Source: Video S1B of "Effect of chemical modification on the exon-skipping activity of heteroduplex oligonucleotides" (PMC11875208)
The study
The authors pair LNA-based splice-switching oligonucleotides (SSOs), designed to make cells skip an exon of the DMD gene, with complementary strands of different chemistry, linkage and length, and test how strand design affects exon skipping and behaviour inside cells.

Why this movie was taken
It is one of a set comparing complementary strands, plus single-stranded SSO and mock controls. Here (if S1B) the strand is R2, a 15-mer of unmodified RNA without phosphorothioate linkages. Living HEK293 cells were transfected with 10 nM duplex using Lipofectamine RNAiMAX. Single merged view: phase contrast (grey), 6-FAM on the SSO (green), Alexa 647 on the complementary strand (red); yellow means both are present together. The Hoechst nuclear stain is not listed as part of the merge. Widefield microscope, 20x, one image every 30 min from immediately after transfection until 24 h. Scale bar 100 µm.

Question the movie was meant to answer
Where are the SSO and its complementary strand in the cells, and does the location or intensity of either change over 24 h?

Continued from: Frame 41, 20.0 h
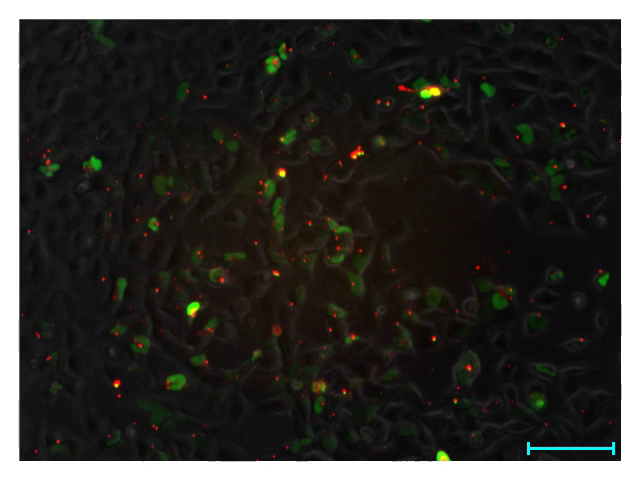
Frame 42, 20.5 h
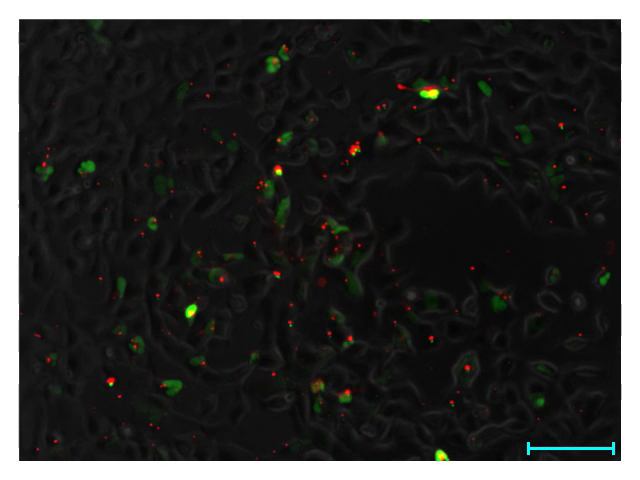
The cells are still releasing duplex at 20.5 h, and a new dose again seems to lose its RNA label within one frame. Near the bottom centre, a punctum that stood alone at 20.0 h now adjoins a bright, nucleus-sized body that is mostly 6-FAM, while the punctum keeps its Alexa 647. The nucleus left of centre that took a second dose is now mainly 6-FAM, so clearing that dose took about an hour. Near the top, the punctum again lies beside its faint 6-FAM cell, which supports overlap over release there.

The massive release changes little: its double-labelled lobe persists, and fine Alexa 647-filled processes still leave it. The thin Alexa 647 band along one side is largely the channel offset, which is greater in this frame, so it does not show RNA clearance catching up. The nucleus loaded at 8.0 h rounds from notched to oval and stays bright.

The round Alexa 647 body below centre is gone, and a similar, fainter disc lies about 75 µm away, so floating material is likelier than release. Haze and dim nuclei fade together again, so that dimming says little about SSO loss.

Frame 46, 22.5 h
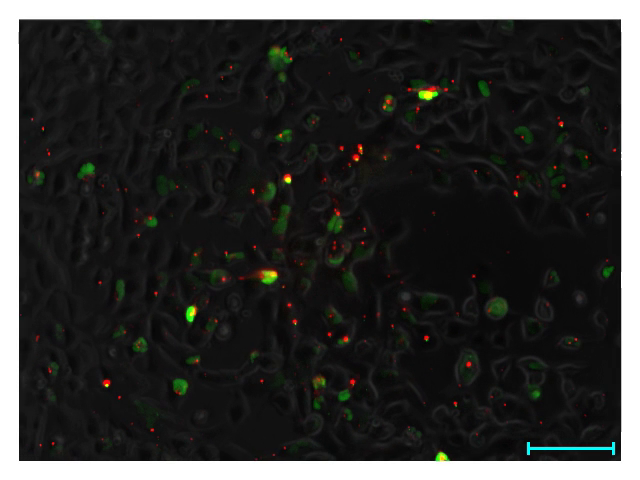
The cells are still taking on large loads at 21.5 h, and one shows the strands parting between compartments. Left of centre, a double-labelled particle, compact until 21.0 h, gives way to a bright mixed nucleus with an Alexa 647-filled, tapering process. By 22.5 h the nucleus is mostly SSO, while Alexa 647 thins and remains along one edge and in the process. RNA, fragments or freed dye therefore probably occupy cytoplasm, and this cell clears them faster than the massive release near the top right, which still carries both labels nine hours after it filled.

Several smaller mixed bodies at 21.0 h are mostly 6-FAM by 21.5 h beside persisting puncta, again fitting rapid RNA decay.

Below the gap, an SSO-filled cell becomes a smooth disc by 22.0 h, wider than its former nucleus. Mitotic rounding with nuclear envelope breakdown could spread SSO through the cell, but swelling or death is also possible.

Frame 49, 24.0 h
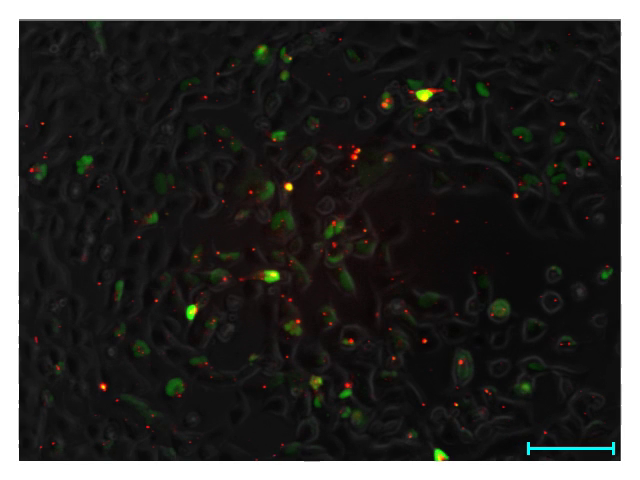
The cells are still releasing duplex at 24 h, and the RNA label still goes first while SSO stays. Below the tapering cell left of centre, puncta at 22.5 h adjoin an Alexa 647-rich, mixed body at 23.0 h; it gains relative 6-FAM by 23.5 h and is a mostly 6-FAM, lobed nucleus by 24.0 h. The tapering cell keeps its bright SSO-filled nucleus as Alexa 647 fades from its edge and process, fitting continued RNA decay or dye loss.

The massive release near the top right draws its lobes into one compact body, still double-labelled, which weakens nuclear fragmentation. The smooth SSO-filled disc below the gap stays round for two hours without dividing, so ordinary mitosis now looks less likely than swelling, death or mitotic arrest.

Over the day, SSO persisted in probable nuclei, while Alexa 647 lasted mainly in puncta, probably packaged cargo. Dye loss alone cannot prove RNA degradation.

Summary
HEK293 cells receive the SSO–RNA duplex in lipid particles, release it into the cell interior, and then treat its strands differently. At 0 h almost no cell carries either label. Double-labelled puncta dot the sheet by 0.5 h, when the first cell holds bright, smooth 6-FAM, and by 2.0–2.5 h many nucleus-sized bodies, probably nuclei, hold SSO. Release continues cell by cell through 24 h. A newly filled body is often rich in Alexa 647, then keeps 6-FAM while its diffuse Alexa 647 disappears, usually within 30–60 min. Neighbouring puncta keep Alexa 647, so packaging probably shields the unmodified RNA and release exposes it to nucleases; strand separation and dye export remain possible. Large loads clear more slowly: one released at 8.0 h lost more than half its nuclear Alexa 647 in two hours but kept a remnant along one edge, one at 21.5 h was mainly SSO by 22.5 h, and one at 13.5 h stayed double-labelled to 24 h. SSO persists for many hours in some nuclei, including the one loaded at 8.0 h.

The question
The movie answers this partly. The SSO moves from puncta into probable nuclei, and clearly filled bodies rise from none at 0 h to about 40 at 7.0 h and about 65 at 23.5 h. The complementary strand's label enters with it but is mostly lost from those nuclei, as at 5.5–7.0 h and 8.0–8.5 h, while persisting in puncta throughout. Companion wells with other complementary strands keep more Alexa 647 in filled bodies, so bleaching or general dye loss is unlikely to explain this; the mock well shows no comparable filled bodies, which argues against autofluorescence. Location and the order of loss are therefore fairly clear. Intensity is not: dim nuclei fade and return at the same frames in several wells (19.0–20.0 h), which marks an imaging change, and the brightest signals saturate. Without Hoechst, nuclear location rests on shape. Alexa 647 reports dye, not intact RNA, and exon skipping is not shown.

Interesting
Cells fill abruptly and at different times, often beside a persisting punctum. Single particles may rupture and partly empty, sometimes twice in one cell (19.5 h). In other cells, damaged endosomes release only a small part of their RNA (PMC12217163). I am moderately confident; faster imaging with galectin-9 and endosomal markers would test this.

Large loads keep Alexa 647 longer, and it also fills cytoplasm and processes while SSO concentrates in the nucleus (8.0 and 21.5 h). Nucleases may be saturated, or freed dye may linger. I am fairly sure of the pattern but not the cause. RNase H is not an obvious candidate, because related LNA SSOs were designed to avoid recruiting it (PMC4081108); compare doses and nuclease-resistant strands, using a FRET-paired duplex and gel analysis of the RNA.

Some SSO-filled nuclei notch or become lobed beside puncta, and one cycles between crescent and oval (11.0–20.5 h). Perinuclear carriers may press on nuclei, or transfection may damage them. My confidence is low, since HEK293 nuclei can be irregular without treatment; confocal imaging of lamin, carriers and a death marker, with mock and empty-lipid controls, would help decide.

